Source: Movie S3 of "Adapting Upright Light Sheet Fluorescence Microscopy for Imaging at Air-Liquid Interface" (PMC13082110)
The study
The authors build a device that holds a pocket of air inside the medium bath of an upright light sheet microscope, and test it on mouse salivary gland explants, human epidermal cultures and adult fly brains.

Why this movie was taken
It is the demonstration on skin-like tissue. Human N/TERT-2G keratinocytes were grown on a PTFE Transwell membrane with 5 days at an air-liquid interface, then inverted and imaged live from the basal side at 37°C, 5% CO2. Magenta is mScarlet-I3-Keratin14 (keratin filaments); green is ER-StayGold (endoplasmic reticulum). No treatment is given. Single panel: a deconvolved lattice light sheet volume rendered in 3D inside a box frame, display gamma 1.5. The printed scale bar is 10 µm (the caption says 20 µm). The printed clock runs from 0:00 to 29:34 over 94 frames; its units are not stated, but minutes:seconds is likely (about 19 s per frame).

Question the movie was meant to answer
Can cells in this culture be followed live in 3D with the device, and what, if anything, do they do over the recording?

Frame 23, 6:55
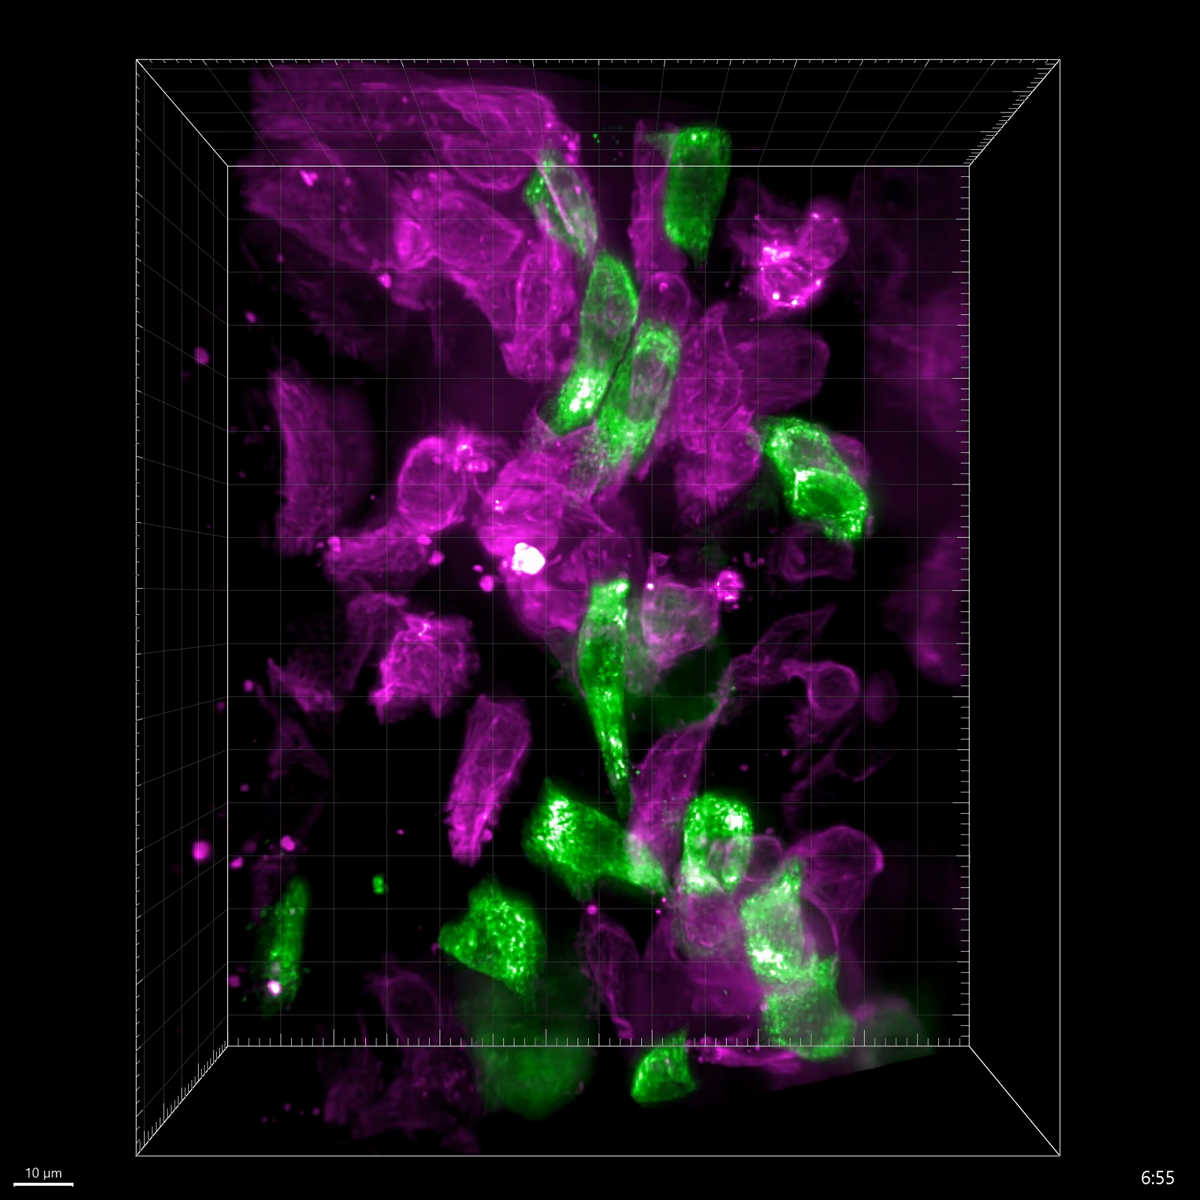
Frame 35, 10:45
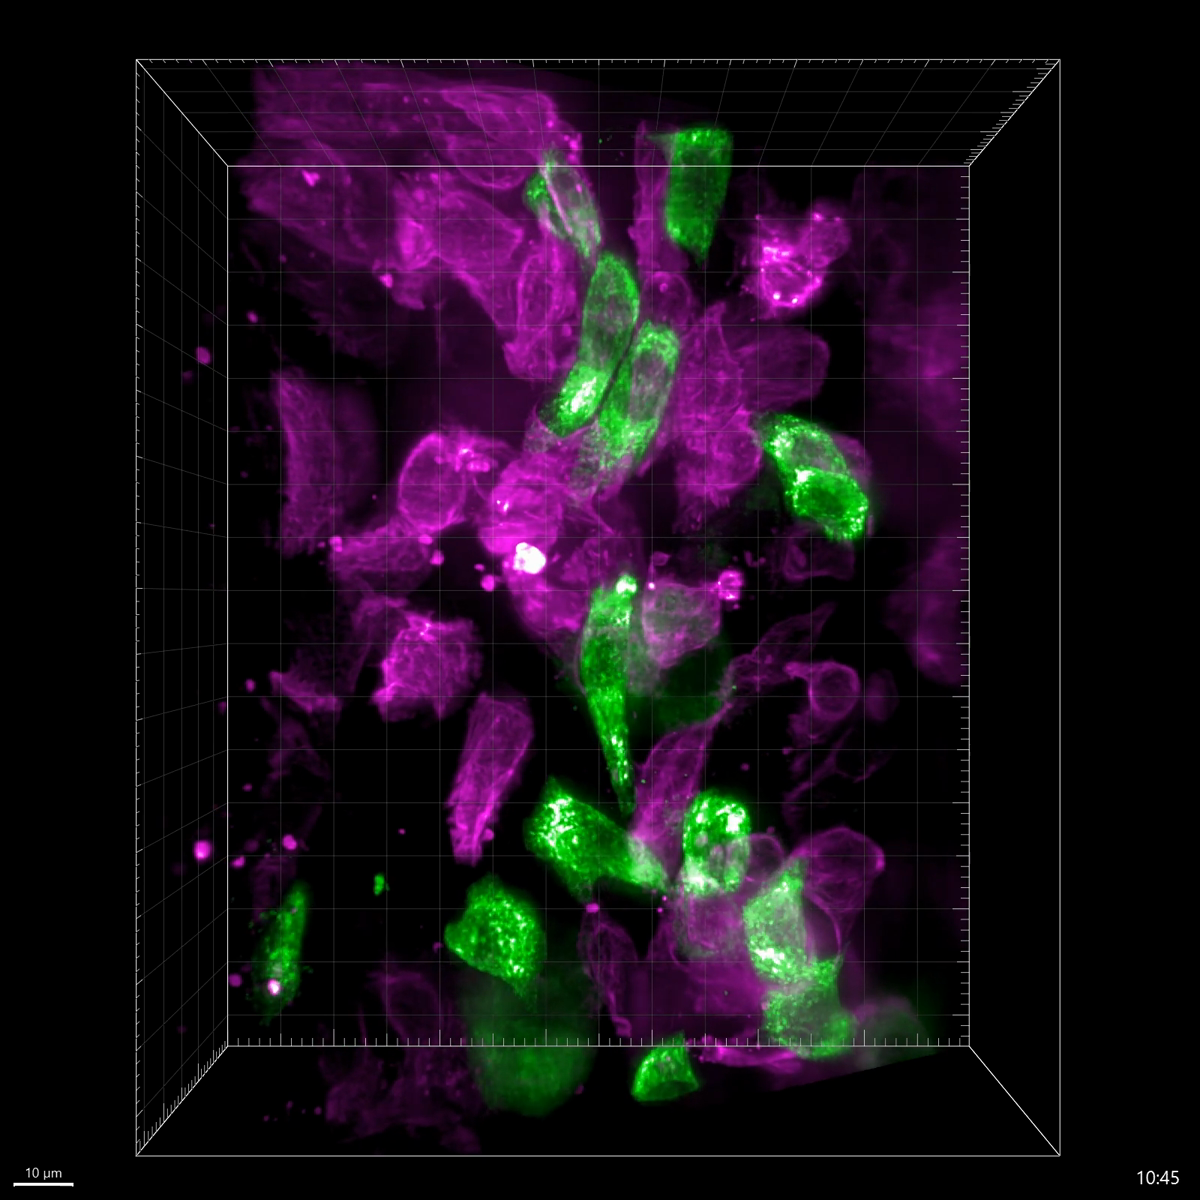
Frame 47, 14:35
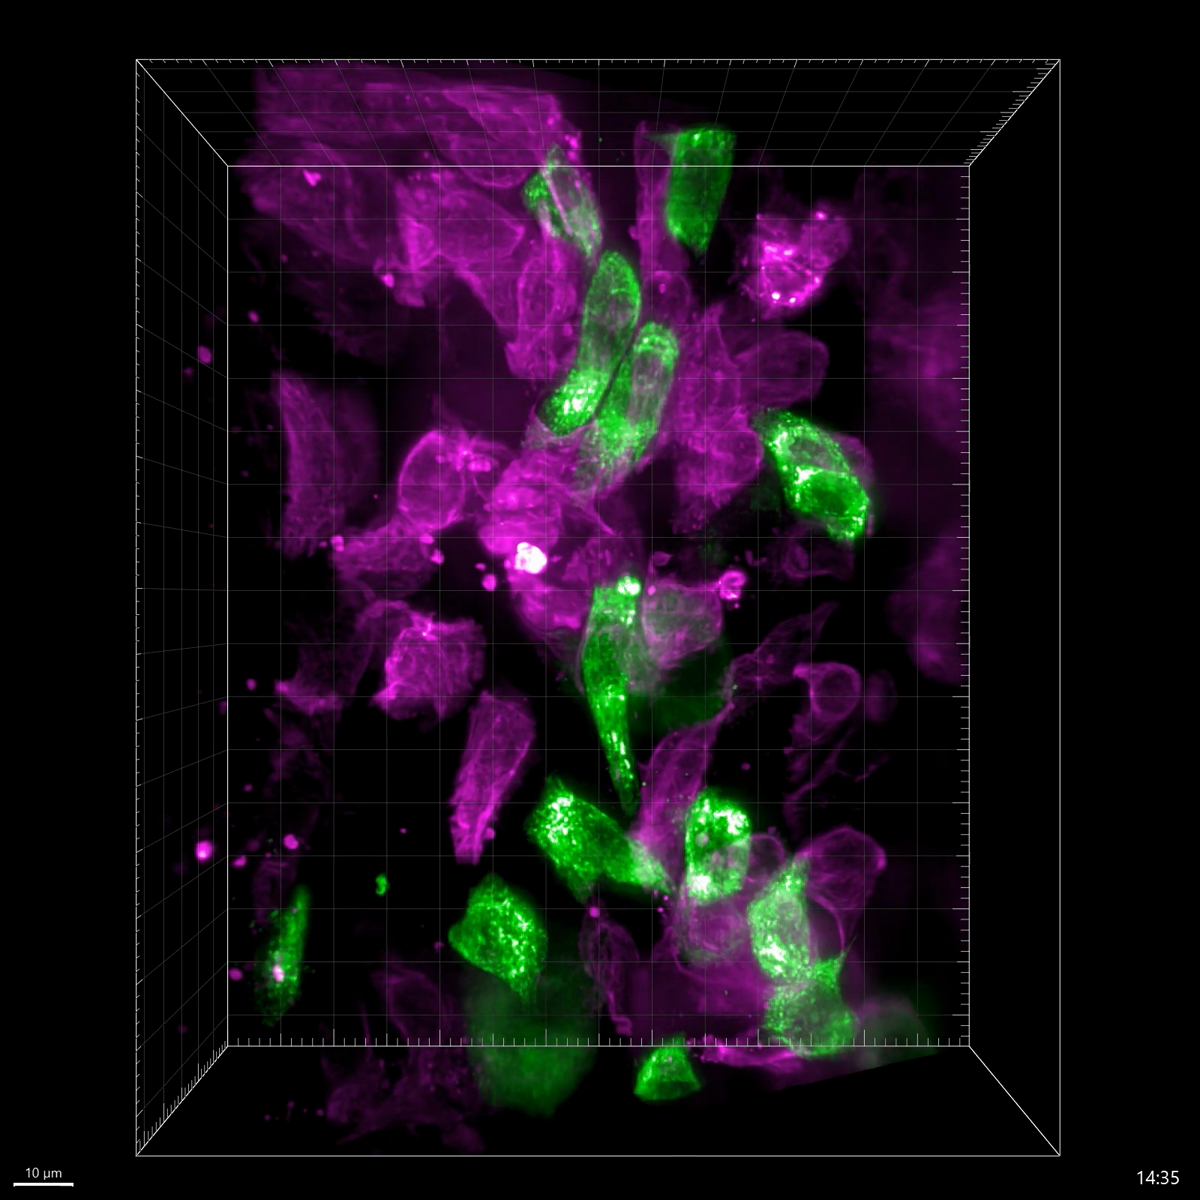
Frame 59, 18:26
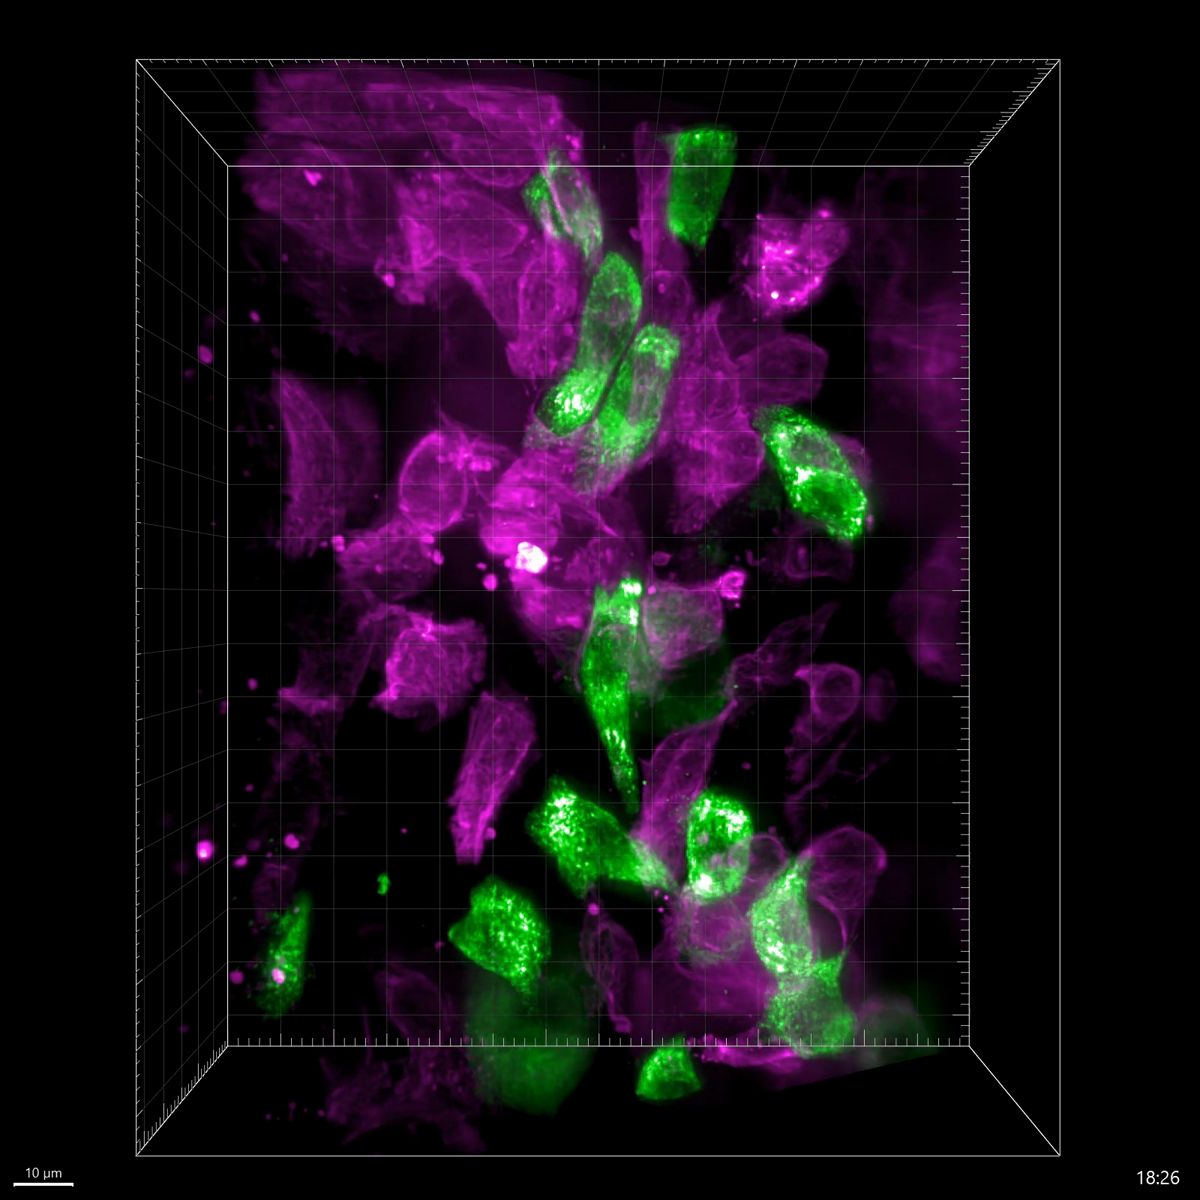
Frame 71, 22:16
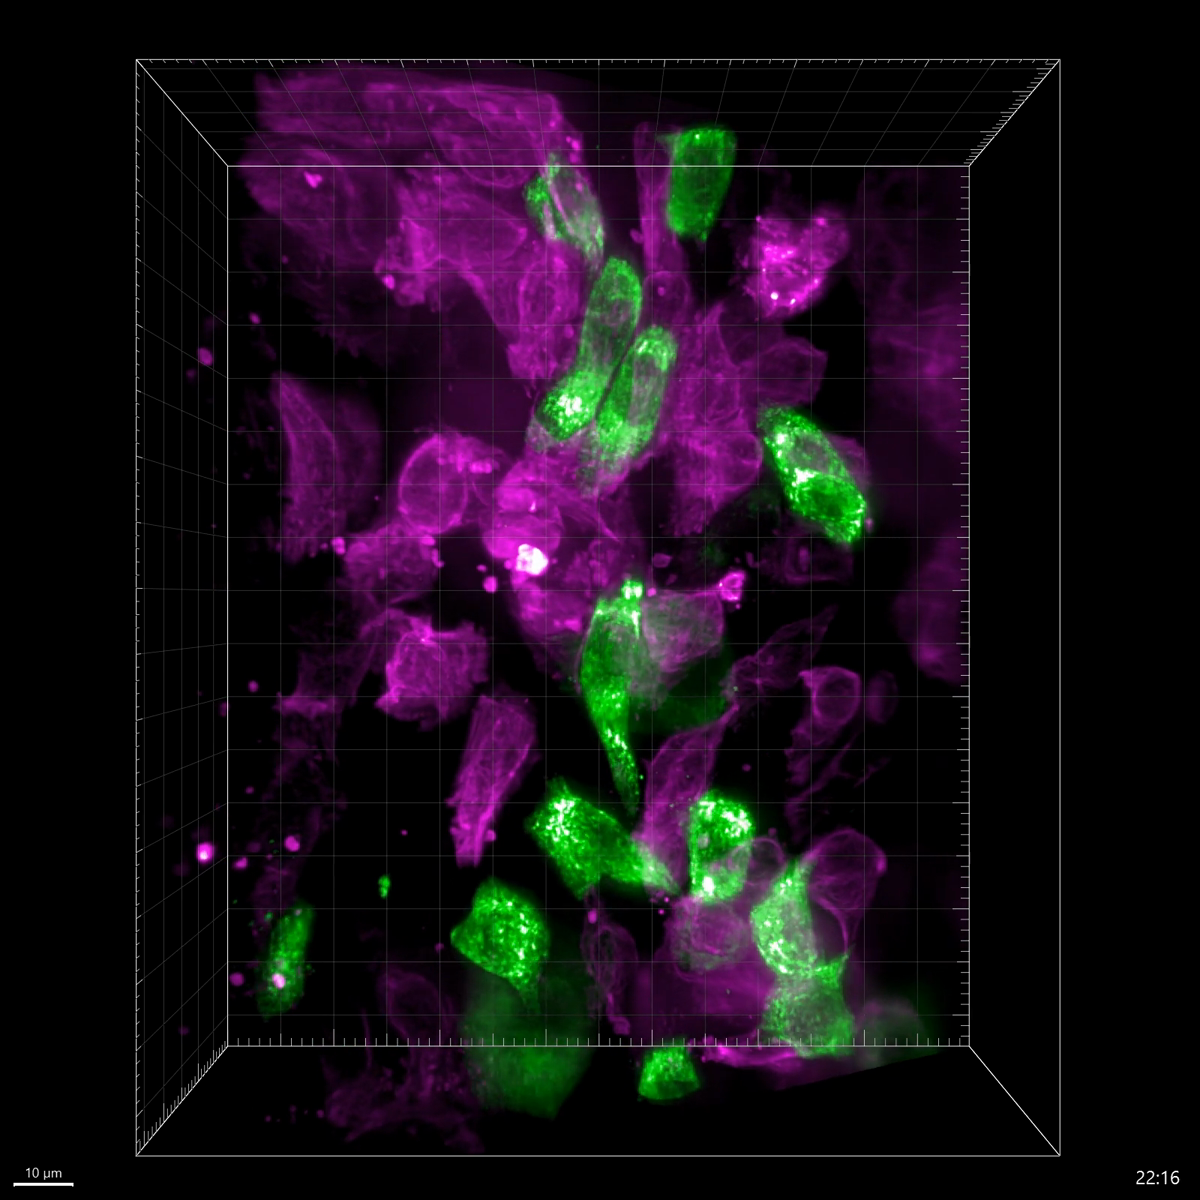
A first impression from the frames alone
ER gathers into a lasting two-lobed knob at one corner, close to a keratin punctum on the neighbour's side. Seen: ER starts along a broad, flat end and from about 5 min concentrates at one corner. It forms a knob by 10:45, later shows two lobes, and stays there to the end while the opposite corner slopes away. A small keratin 14 punctum at the neighbour's corner lies beside it. Known: in epithelial cells, ER tubules associate with desmosomes and their keratin filaments. Inference: the knob could be ER accumulating at a loaded cell-cell junction, with the unattached shoulder drawing in around it. This would link local adhesion to ER position in a living skin model. A trapped ER whorl, stress-induced ER clustering or chance overlap in projection could look the same.

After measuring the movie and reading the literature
ER crowds into one corner of a keratinocyte
In one living human skin cell the brightest endoplasmic reticulum moves to one corner and stays there, but other cells in the field shift their ER about as much and nothing measured ties the corner to a cell junction.

What cannot be tested comes first: the movie is one rendered view with no junction or membrane marker, so contact between the ER knob and the keratin spot can be neither shown nor excluded.

The visible event is real, in one cell. A tapered ER-labelled keratinocyte starts with bright ER along its blunt end. The share of saturated ER in the right third rises from 0.14 at frame 1 to 0.54 by frames 21-25 and 0.75 by frame 60. A two-lobed knob is clear by frames 33-39 and persists. Its white colour is display saturation, not keratin. Saturated area over the whole cell rises, while 6 of 6 other ER regions end lower, so gain or bleaching does not explain it.

Several measurements reduce its importance. Knob area is roughly flat, near 5 µm², and the largest bright patch shrinks, so relocation or compaction fits better than measured accumulation. Bright ER shifts 0.29 cell radii here, but 5 of 8 comparison regions shift as much or more. A second streak lower on the same flank grows more than the knob does, from 0.3 to about 6-7 µm². Time order is mixed: half-change falls at frame 24 for the left margin, 27 for bright ER, 31 for the right edge and 58 for the shoulder top. My earlier reading that ER leads retraction is withdrawn. Part of the rightward movement is field drift.

The junction reading is not supported. The keratin spot is there from frame 1, and the ER edge was still 3.2-3.7 µm from it while ER was focusing; it came within 1.0-1.5 µm only late. The spot changes abruptly between frames 38 and 39. In its favour, the knob ends as the nearest of 28 ER clusters to a keratin spot, a comparison made after the fact.

The best description is ordinary ER redistribution in a cell changing shape, perhaps with thickening along the view. The cause is untested. The source paper reports only shape change here and ER motion in two other cells; Fig 3, Fig S2, Table S1 and Movie S4 do not describe this event. ER-desmosome association in keratinocytes is known as fine tubules at identified desmosomes, and ER relocation to epithelial edges is known. What remains is a single example. Optical sections with desmoplakin and membrane markers would decide whether a junction is there.

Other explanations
Rivals overlap and need not sum to 1.
1. ER gathering at a loaded desmosome (about 7%). For: ER-desmosome association is established in keratinocytes; at the end the knob is the ER cluster nearest to a keratin spot (3.2 µm centre to spot, 1 of 28 ER clusters, one debris object left out of 29); the corner holds while the shoulder draws back. Against: ER was focusing while 3.2-3.7 µm away; the punctum is older than the knob and changes abruptly; the larger streak has no punctum. The ER edge is not the plasma membrane, so the gap weakens contact but does not exclude it. Untested: depth, junction marker.
2. Thickening or tilt along the line of sight (about 30%, can coexist). For: flat area with brighter peaks, rendered view, changing outline. Against: distinct lobes with changing internal structure.
3. ER whorl or light-stress clustering (about 10%). For: compact, persistent, brightening, overexpressed reporter. Against: 6 of 6 other ER regions do not end with more saturated area.
4. Nearness to the punctum is unrelated to the ER (about 65%). For: 23-25% of ER-cell edge lies within 4 µm of a keratin spot with a permissive detector. Against: the knob is nearest of 28 at the end, though picked after the fact.
5. Display, bleaching or gain alone (under 3%): checks.

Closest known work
Nearest opened: PMC11317759 (passages), a review of Bharathan et al. 2023: ER tubules contact the desmosome plaque and keratin, mirrored on both sides, in A431, HaCaT and primary keratinocytes. Same: keratinocyte ER near keratin-linked junctions. Differs: fine tubules at identified desmosomes; here a µm-scale mass with no identified junction. 
PMC10960982, the primary paper: tried, not available; Bharathan, Giang and Chew are also authors of the source paper. 
PMC12527913 (passages): ER sheets move to and accumulate at concave epithelial edges. Same: ER relocating towards an edge. Differs: gap edges, sheet scale. 
PMC11236710 (passages): ER-PM contacts denser at the back of migrating RPE-1 cells. Same: ER asymmetry in a moving cell. Differs: contact reporter, no compact mass. 
PMC10917420 (abstract) and PMC7010626 (abstract): leads only. 
What is left as new: one example of a compact two-lobed corner accumulation in a 3D keratinocyte culture; no new mechanism.

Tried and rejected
Keratin/ER overlap in the white knob: rejected, saturation. Gain, bleaching or field-wide clustering: rejected. Net accumulation in the knob: not shown. 'ER first, retraction later', in my first draft: withdrawn, because the left margin shifts at about the same time or earlier. 'The cell moves 17-22 px': narrowed, part is drift. ER redistribution as special to this cell: rejected, 5 of 8 comparisons match or exceed it. Weak measurements: the a check tracker jumped between clusters and was dropped; keratin spot counts vary from 66-68 to about 300 with the detector, so chance nearness is approximate; block registration was partly captured by the fixed grid; the detected left end flickers late on.

